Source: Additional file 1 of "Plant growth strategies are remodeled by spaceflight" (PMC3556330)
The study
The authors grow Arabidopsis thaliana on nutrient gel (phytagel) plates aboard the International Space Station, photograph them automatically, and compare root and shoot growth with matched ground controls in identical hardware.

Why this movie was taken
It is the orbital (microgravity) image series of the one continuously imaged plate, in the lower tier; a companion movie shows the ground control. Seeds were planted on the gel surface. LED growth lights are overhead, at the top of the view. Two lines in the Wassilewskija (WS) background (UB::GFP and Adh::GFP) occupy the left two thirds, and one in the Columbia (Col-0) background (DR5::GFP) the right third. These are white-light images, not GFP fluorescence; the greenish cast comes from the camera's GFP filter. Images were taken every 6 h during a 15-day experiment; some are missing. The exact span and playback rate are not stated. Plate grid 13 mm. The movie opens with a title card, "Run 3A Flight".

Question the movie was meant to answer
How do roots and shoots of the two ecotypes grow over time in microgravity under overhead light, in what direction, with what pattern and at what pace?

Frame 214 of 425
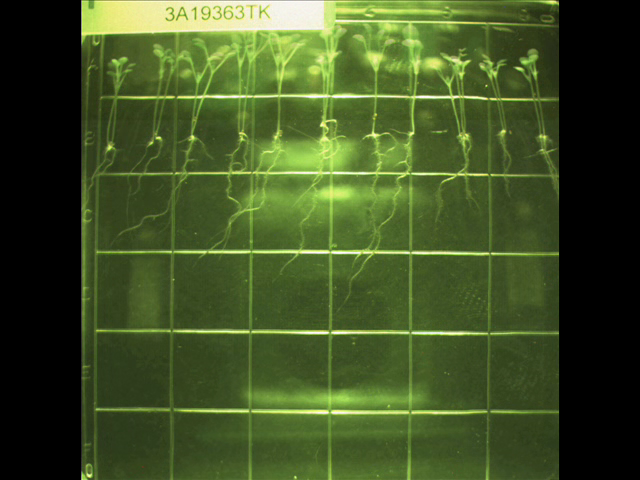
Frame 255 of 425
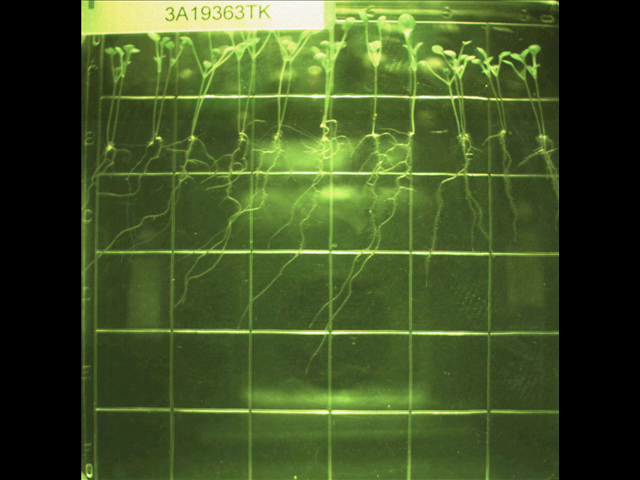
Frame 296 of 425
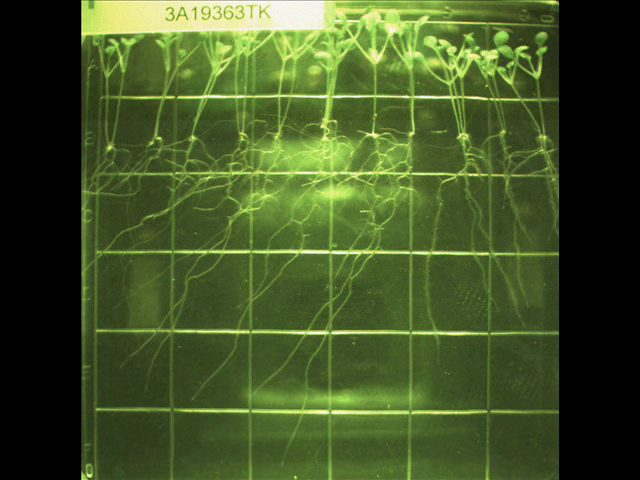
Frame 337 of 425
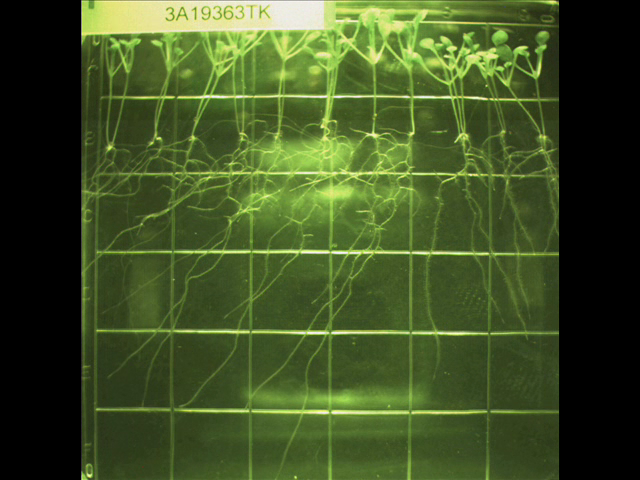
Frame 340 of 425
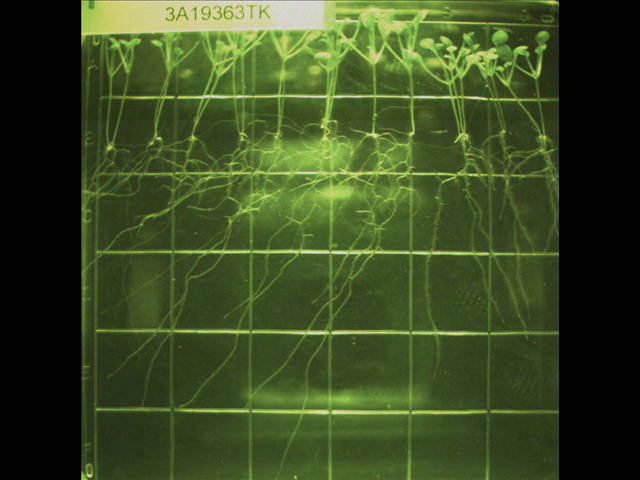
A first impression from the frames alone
WS roots lose waving with distance but keep their slant. Seen: upper WS primaries are wavy, while segments laid down from about 255 onward are straighter and still hold an oblique heading to one side. Inference: waving and skewing have partly separate controls. Fading could reflect root age, depth in the gel, weaker light farther from the lamps or lower contact stiffness. The change falls partly near a gap in the image series, so its onset is poorly timed.

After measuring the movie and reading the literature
Space-grown roots straighten but stay slanted
On one space-station plate, five of five long roots of one Arabidopsis strain wiggled over their first 2-3 cm and then grew straighter while still slanting to one side, but ground roots straightened too, and the source paper already concludes that wiggling and slanting can be separated.

The tests that separate control would need, varying gel stiffness or light distance and reading epidermal twist, cannot be run on these movies. What can be measured is shape.

Six flight and six ground WS roots were traced. Beyond 36 mm, five of five long flight roots are straighter than in their own upper stretches, 2-3.5 degrees RMS against 7-16, and all five still slant to the image left by 18-43 degrees. A synthetic straight line reads 1.4 degrees and synthetic waves are recovered, so this is not lost resolution. The first reader's observation stands, with limits. Waviness does not fall steadily: three of six roots become wavier before straightening, and F5b straightens late. The slant is at or above its starting value in all five, but weaker than in the 10-24 mm stretch in two. Frames 305-336 are a held picture.

The ground plate argues against a microgravity cause. Waviness fell in six of six ground roots by 10-24 mm and further by 26-36 mm in five of five. Slant did not uniformly rise there: it was higher at 26-36 mm in three of five.

The one flight difference is a longer wavy phase. At 10-24 mm five of six flight roots exceed all six ground roots (p=0.004). The window was chosen after seeing the data; 20 of 30 window choices gave p<0.05 and 10 did not. There is one plate per condition, and much of that stretch grew during missing images, so an unseen event on orbit remains possible.

Why waving fades is untested. Flight roots extend two to three times faster per frame later, but most ground roots straighten without such a speed-up. Three of four late side roots starting beside wavy primaries were fairly straight, weakly against lamp distance. Roots keep their sharpness though they dim, so shallow growth into the gel is not excluded. Col-0 gave mixed results and no claim is made for it.

All six source figures were viewed. The paper plots the persistent slant (Fig. 5B), says pronounced waving is absent at 8.5 days and that skewing and waving can be disconnected. PMC5286820 shows WS roots skewing with reduced waving under reversed tilt on the ground. What remains new is a per-root profile of the decline and its presence on the ground: a modest addition to a known dissociation, not evidence of separate control.

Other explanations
Probabilities overlap; causes may combine.
1. Longer waves with faster growth (0.3). For: flight speed rises; turning points fall from 0.46 to 0.28 per mm. Against: RMS still falls with 10-mm windows (16.2 to 6.3 deg), and most ground roots straighten without a matching speed-up.
2. Lamp distance or plate height (0.15). For: straight parts lie lower. Against, weakly: 3 of 4 late side roots starting beside wavy primaries were fairly straight over their first 10 mm (4.7, 6.1, 6.9 deg); the fourth, L6, was 12.3. Side roots may differ by nature.
3. Weaker contact or growth into the gel (0.15). Image width stays 2-3 px, but that is near the resolution limit, so shallow embedding is untested. Peak brightness does fall toward the tip in most roots, which is mildly for it. Fully embedded roots are reported not to skew, and these do.
4. Crowding or collisions (0.15). F4a/F5b and F7/F8 cross. F6 and all ground roots also straighten.
5. A disturbance in the image gap causing the flight excess at 10-24 mm (0.3, for that excess only). Cannot be tested: images missing.
6. Tracing or video artefact (<0.05): excluded by synthetic lines.

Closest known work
Nearest is the source, PMC3556330 (opened): same plate, skew kept, waving subtle, the two called separable. Left as new: only the per-root profile of waviness, and that ground roots straighten too.
PMC5286820 (opened at passages): WS roots at a 135-degree plate angle skew with reduced waving, measured as straightness and wave density. Same dissociation, but produced by tilt rather than by position along a root.
PMC3533921 (opened at passages): commentary that both occur in microgravity; no decline in the passages read.
PMC9187721 (opened at passages): mechanical model linking waving to tip force, free-zone length and growth rate; no fading along roots in the passages read.
PMC7064724 (opened at passages): WS, Col-0 and mutants at 4 and 8 days in spaceflight; skew angles, no waviness profile found.
PMC3276130: seen in search only.

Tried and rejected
Against or unhelpful to the reading:
- F5b became wavier at 26-36 mm (14.3 deg); 3 of 6 flight roots became wavier from 2-10 to 10-24 mm; slant weakened late in F8 and F4a.
- F3 shows no trend with path (rho 0.00) and ends at 29 mm.
- Flight-ground difference absent at 2-10 mm (p=0.94) and 26-36 mm (p=0.22), and in 10 of 30 window choices.
- Col-0 is not uniform. Flight c9 and c10 fall (26.8 to 8.2; 27.2 to 8.2 deg) but c9 rises to 10.3 at its end; c9c falls, c9b does not. Ground c9 falls slowly; c10 rises before falling. No claim is made for Col-0.
- Side root L6 is wavy.
Checks done: synthetic lines (10), grid masking (37, 40), window length (29, 40), crossing pairs (40). Dating in hours failed, so results are in mm and frames. Image width is near the resolution limit (37). Root identity after the F4a/F5b and F7/F8 crossings is uncertain; some crossings may swap partners.

